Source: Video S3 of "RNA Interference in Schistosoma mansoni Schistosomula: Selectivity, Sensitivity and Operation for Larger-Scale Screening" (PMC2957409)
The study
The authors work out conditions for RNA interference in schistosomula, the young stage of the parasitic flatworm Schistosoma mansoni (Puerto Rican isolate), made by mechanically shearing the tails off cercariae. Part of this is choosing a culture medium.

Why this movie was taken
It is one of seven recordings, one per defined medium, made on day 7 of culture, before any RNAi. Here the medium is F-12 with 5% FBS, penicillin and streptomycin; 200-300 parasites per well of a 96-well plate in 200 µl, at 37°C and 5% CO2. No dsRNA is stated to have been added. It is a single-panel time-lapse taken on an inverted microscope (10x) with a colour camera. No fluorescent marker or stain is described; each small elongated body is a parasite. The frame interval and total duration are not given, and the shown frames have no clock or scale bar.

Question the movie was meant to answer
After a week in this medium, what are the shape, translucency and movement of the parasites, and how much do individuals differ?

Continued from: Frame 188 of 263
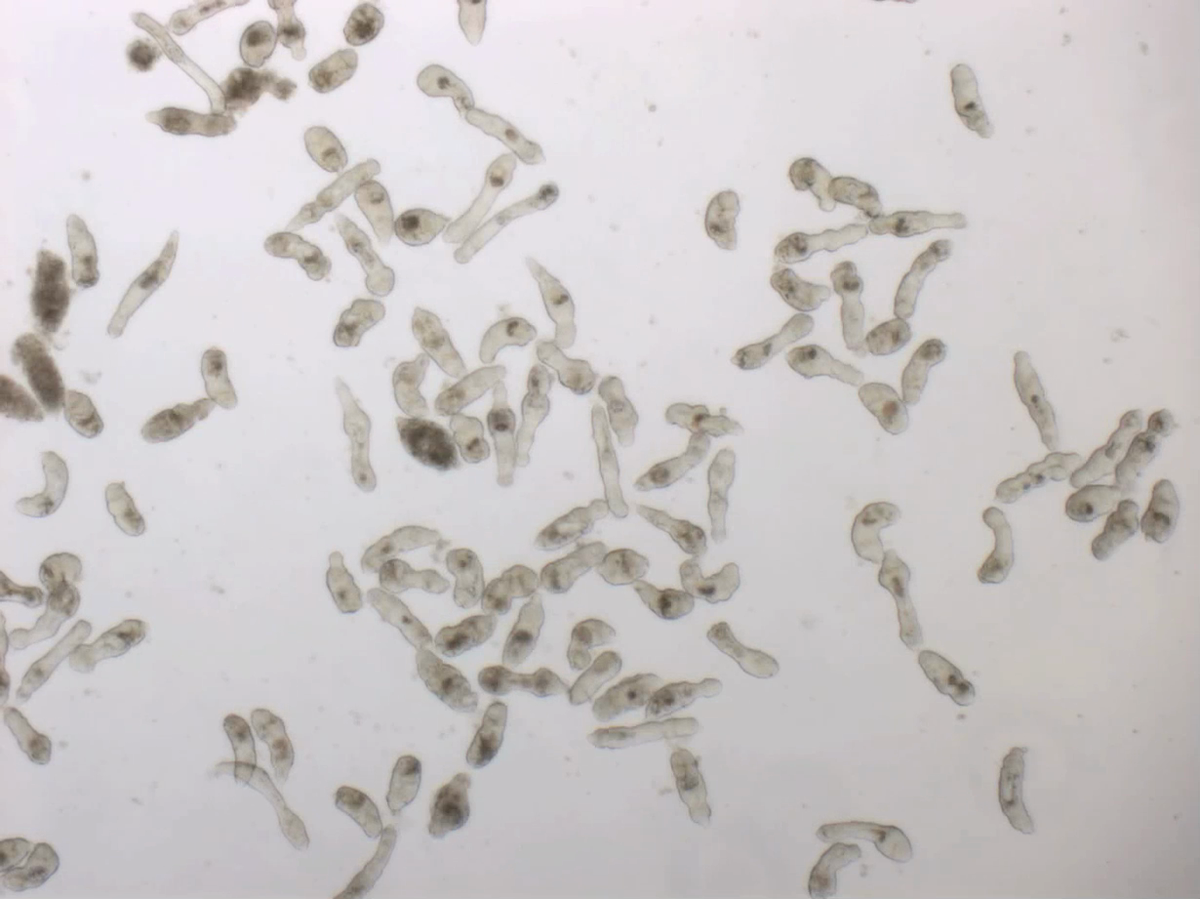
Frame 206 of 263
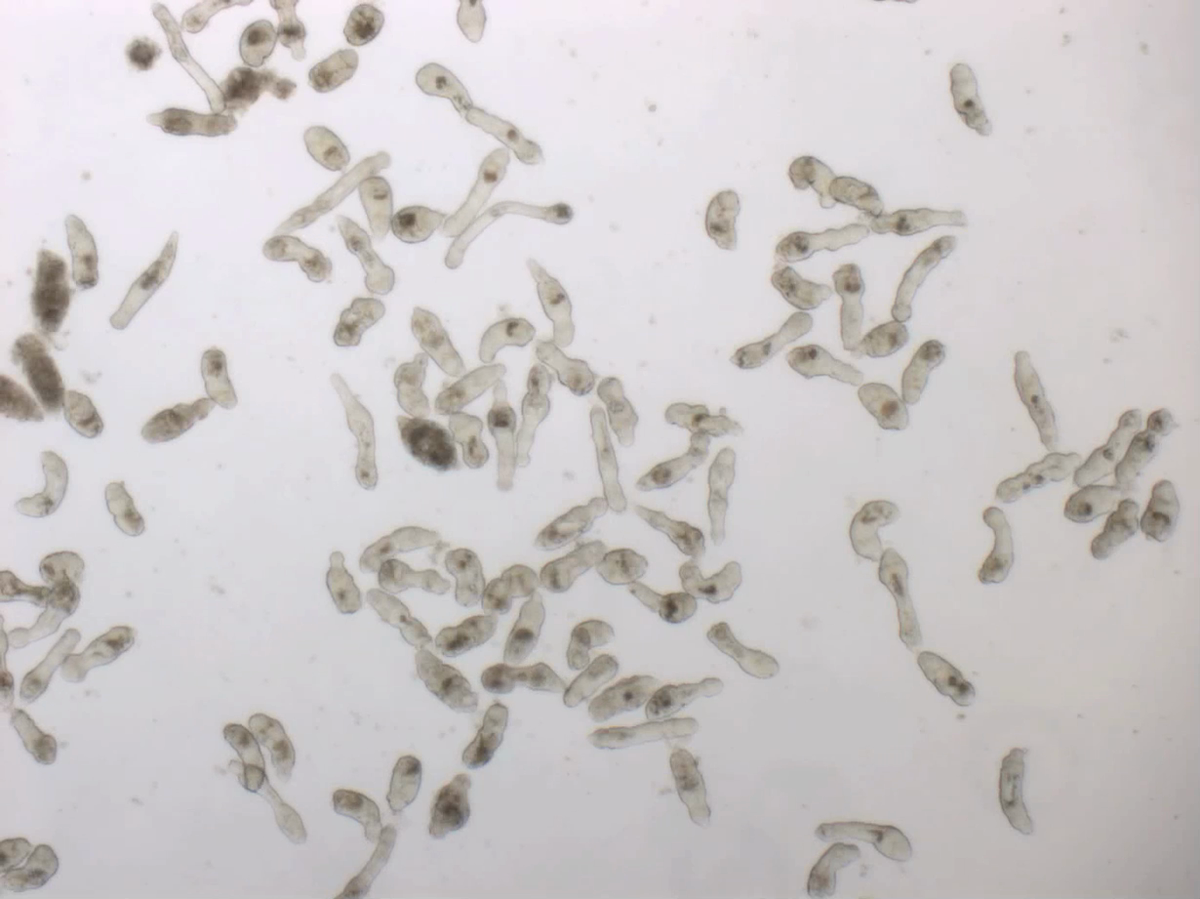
The clearest action is a bend followed by a stretch in the slender worm with a dark, rounded end, above the central group. It starts nearly straight, then folds progressively at midbody as the dark end swings down. It holds that elbow briefly, then lengthens late into a thinner, S-shaped arm. Longitudinal muscle on the inner flank probably shortens first. Circular muscle then narrows the arm and pushes parenchyma toward its end. Its other end shifts little, so this looks like active bending rather than drift.

Elsewhere, a nearby worm with serial narrowings smooths out and extends, while the dumbbell-shaped worm below the central group partly fills its waist. At the lower side of the same mass, a worm draws one end into a thin neck while its dark end stays round. The oval worm touching the dark central body squeezes out a narrower lobe, and its dark bar turns from crosswise to lengthwise, as soft contents would if pressed into a neck. In the separate trio, the lower worm abruptly pulls its free arm in near the end. The slender worm near the dark bodies shortens only slightly. Most others barely change, and the granular bodies remain inert, so after a week in this medium vigorous movement is still confined to some individuals.

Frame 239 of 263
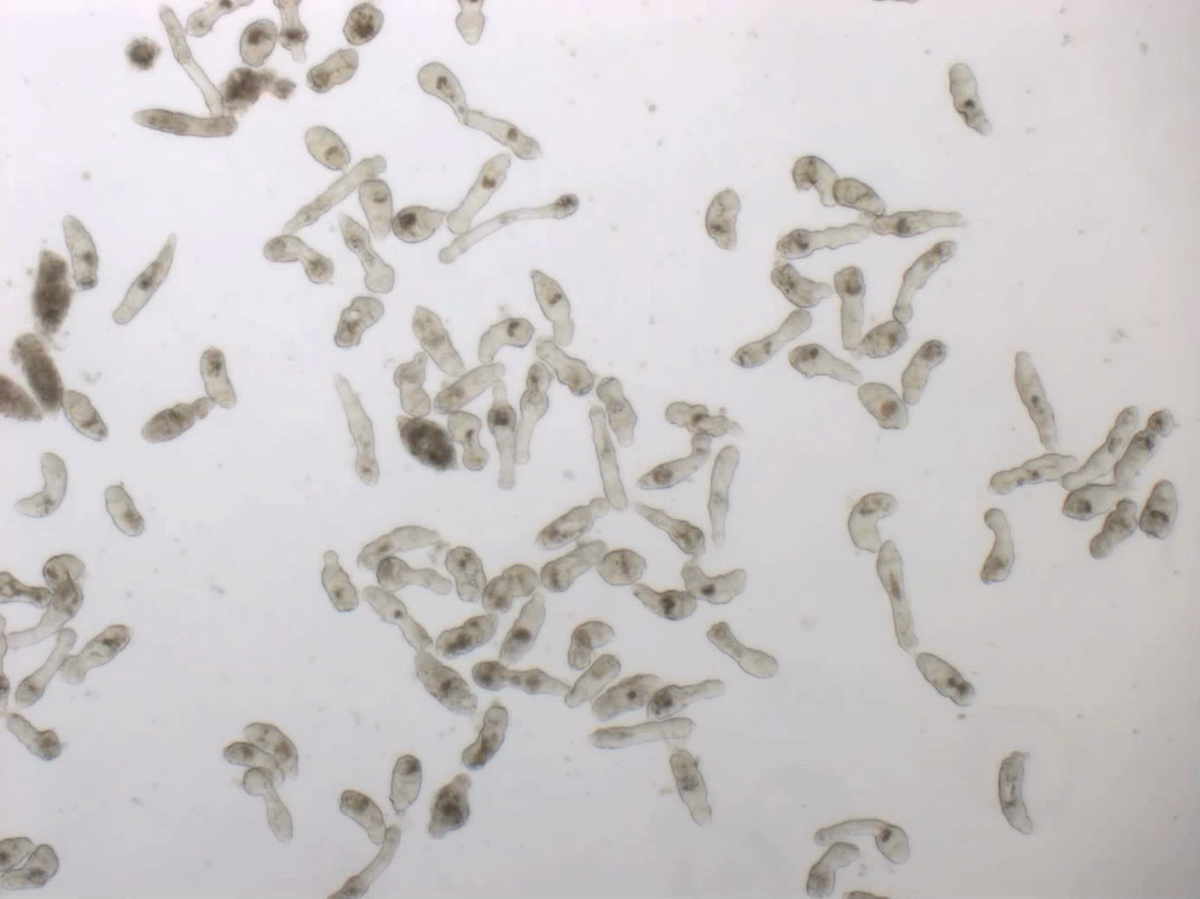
The worms continue to bend, stretch and relax, and the darker worm near the upper edge now extends by about a fifth. Its segmented, blunt outline draws out into a longer, smoother taper while its inner end stays against its neighbour, so circular muscle is probably squeezing the free end forward. This lengthening is much better evidence of its own activity than the earlier swing, and shows that a somewhat darker body need not be dead.

In the trio below the central mass, an upright worm folds into an arch fairly quickly midway through, then holds. The lower worm had already pulled in its free arm before this fold began, so the fold did not trigger that contraction, although the worms touch and may push one another. The worm that had drawn out a thin neck now fills it into a broad taper, while the former dumbbell draws its free end out longer. The slender worm above the central group relaxes its S-shape into an almost straight arm, confirming a reversible bend. The slender worm near the dark bodies keeps shortening and is now close to its earlier contracted length. Most others change little, and the granular bodies remain inert.

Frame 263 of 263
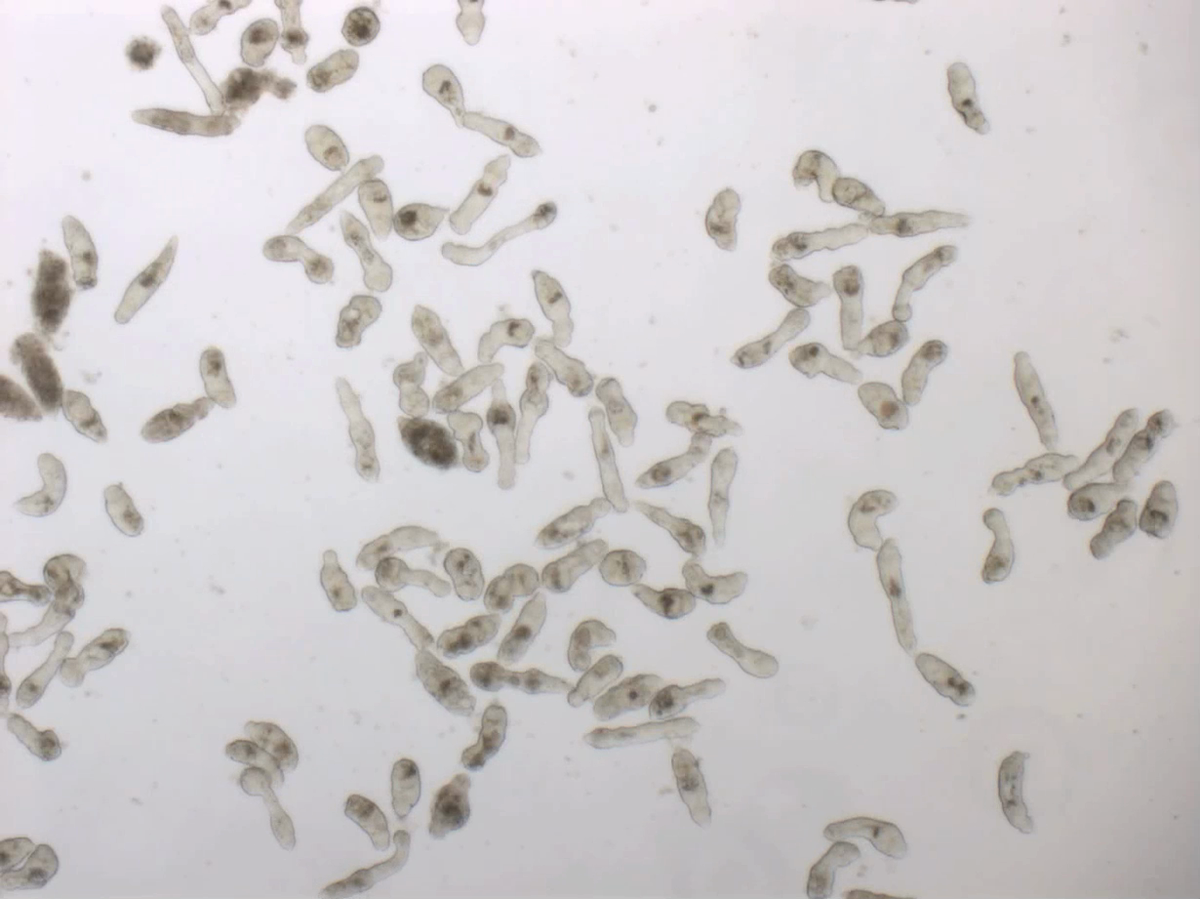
The worms are still switching between stretch and contraction as the recording ends. The slender worm above the central group holds its nearly straight arm at first, then gradually draws its dark, rounded end back while its pale end thickens and curls. Longitudinal muscle is probably shortening it, more strongly on one flank, while displaced parenchyma widens the pale end. Near the lower edge, an arched worm also shortens slightly and its thin arm thickens, evening out its outline without losing the arch.

Other worms act locally: the lower worm of the trio draws out a narrow neck again, and a worm crossing the lower edge of the field bends late, drawing its visible end away from its neighbours. The upright worm beside the end-to-end pair, bent earlier, now just holds its posture. Most translucent worms barely change, and the granular bodies remain inert. After a week in F-12 with serum, then, most worms remain translucent and some move well, but vigour varies widely, so a later RNAi movement phenotype would need scoring across many individuals.

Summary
Each schistosomulum changes shape by setting circular muscle, which narrows and lengthens it, against longitudinal muscle, which shortens and bends it. The nearly incompressible parenchyma passes the pressure along. The muscle mechanism is known from flatworms generally, and cultured schistosomula are known to move mainly by repeated shortening and elongation (PMC3894222); the movie shows only the outward result. With no clock, I give times as frame numbers. The slender worm near the dark bodies stretches to its longest around frames 44 to 60, shortens by about a third by frame 88, pauses, recovers most of the lost length by about frame 140, then slowly slides back almost to its contracted length by the end. A worm in the looser group straightens around frame 107, then pulls its end back by frame 122. Around frame 206 the slender worm above the central group folds and stretches; it relaxes by frame 239 and draws back by frame 263. Worms bend, form waists and extend on independent schedules, often holding a posture between changes. Most stay near their starting positions. Many translucent worms barely change, and the granular dark bodies show no self-driven movement; those at the field edge keep the same outline and texture throughout, and the small tilts of the central one are probably pushes from neighbours.

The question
The movie answers the question partly. Shape and translucency are clear from frames 1 and 263: most of roughly a hundred worms are translucent and smooth-edged, ranging from slender to oval, bent or waisted, while several are dark, granular and probably dead. Frames 88, 122, 206 and 263 show reversible movement, vigorous in some worms and slight in many, so individuals differ widely. A darker worm near the upper edge lengthens by about a fifth (frames 206 to 239), so darkness alone does not mean death. The authors' recordings in two other media give a scale: over equal numbers of frames, worm silhouettes change about as much here as in M199, but clearly less than in Basch Medium 169, where worms are also longer and more alike. That ranking assumes the recordings share a frame interval, which is not stated. Without a clock or scale bar, rates and sizes cannot be measured, and stillness here cannot prove death.

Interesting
1. Several worms end shorter than they began. The worm above the central group, one in the cluster farthest from the dark bodies, an isolated worm near the far upper corner (about a quarter shorter) and a slender worm below the dark bodies (more than a third shorter) contract slowly and stay compact. Others end longer, including the darker worm near the upper edge. This could mean tonic contraction, perhaps a response to light, cooling or handling, or chance sampling of a slow cycle. The shortening is clear, the cause unknown. Measure all lengths under controlled temperature and illumination.

2. Strong flexing produces little travel. Worms may lack grip on plastic, or lack the coordinated sucker attachment needed to crawl; in another culture study suckers became clearly visible only in later, liver-stage larvae (PMC6375649). I am confident of the poor displacement, not of its cause. Compare worms on plastic, collagen and skin-like gels while filming the suckers.

3. Most worms keep compact dark patches that change form with the body. In the oval worm touching the dark central body, a crosswise bar becomes a lengthwise strip as the worm narrows (frames 188 to 239), as soft contents in a cavity would. Gut contents are plausible, since gut genes are active well before blood feeding (PMC3166049), but remaining gland material is possible. No blood feeding is described, so blood pigment is a less obvious source. Test identity with a fluorescent gut tracer, gland markers and sections.

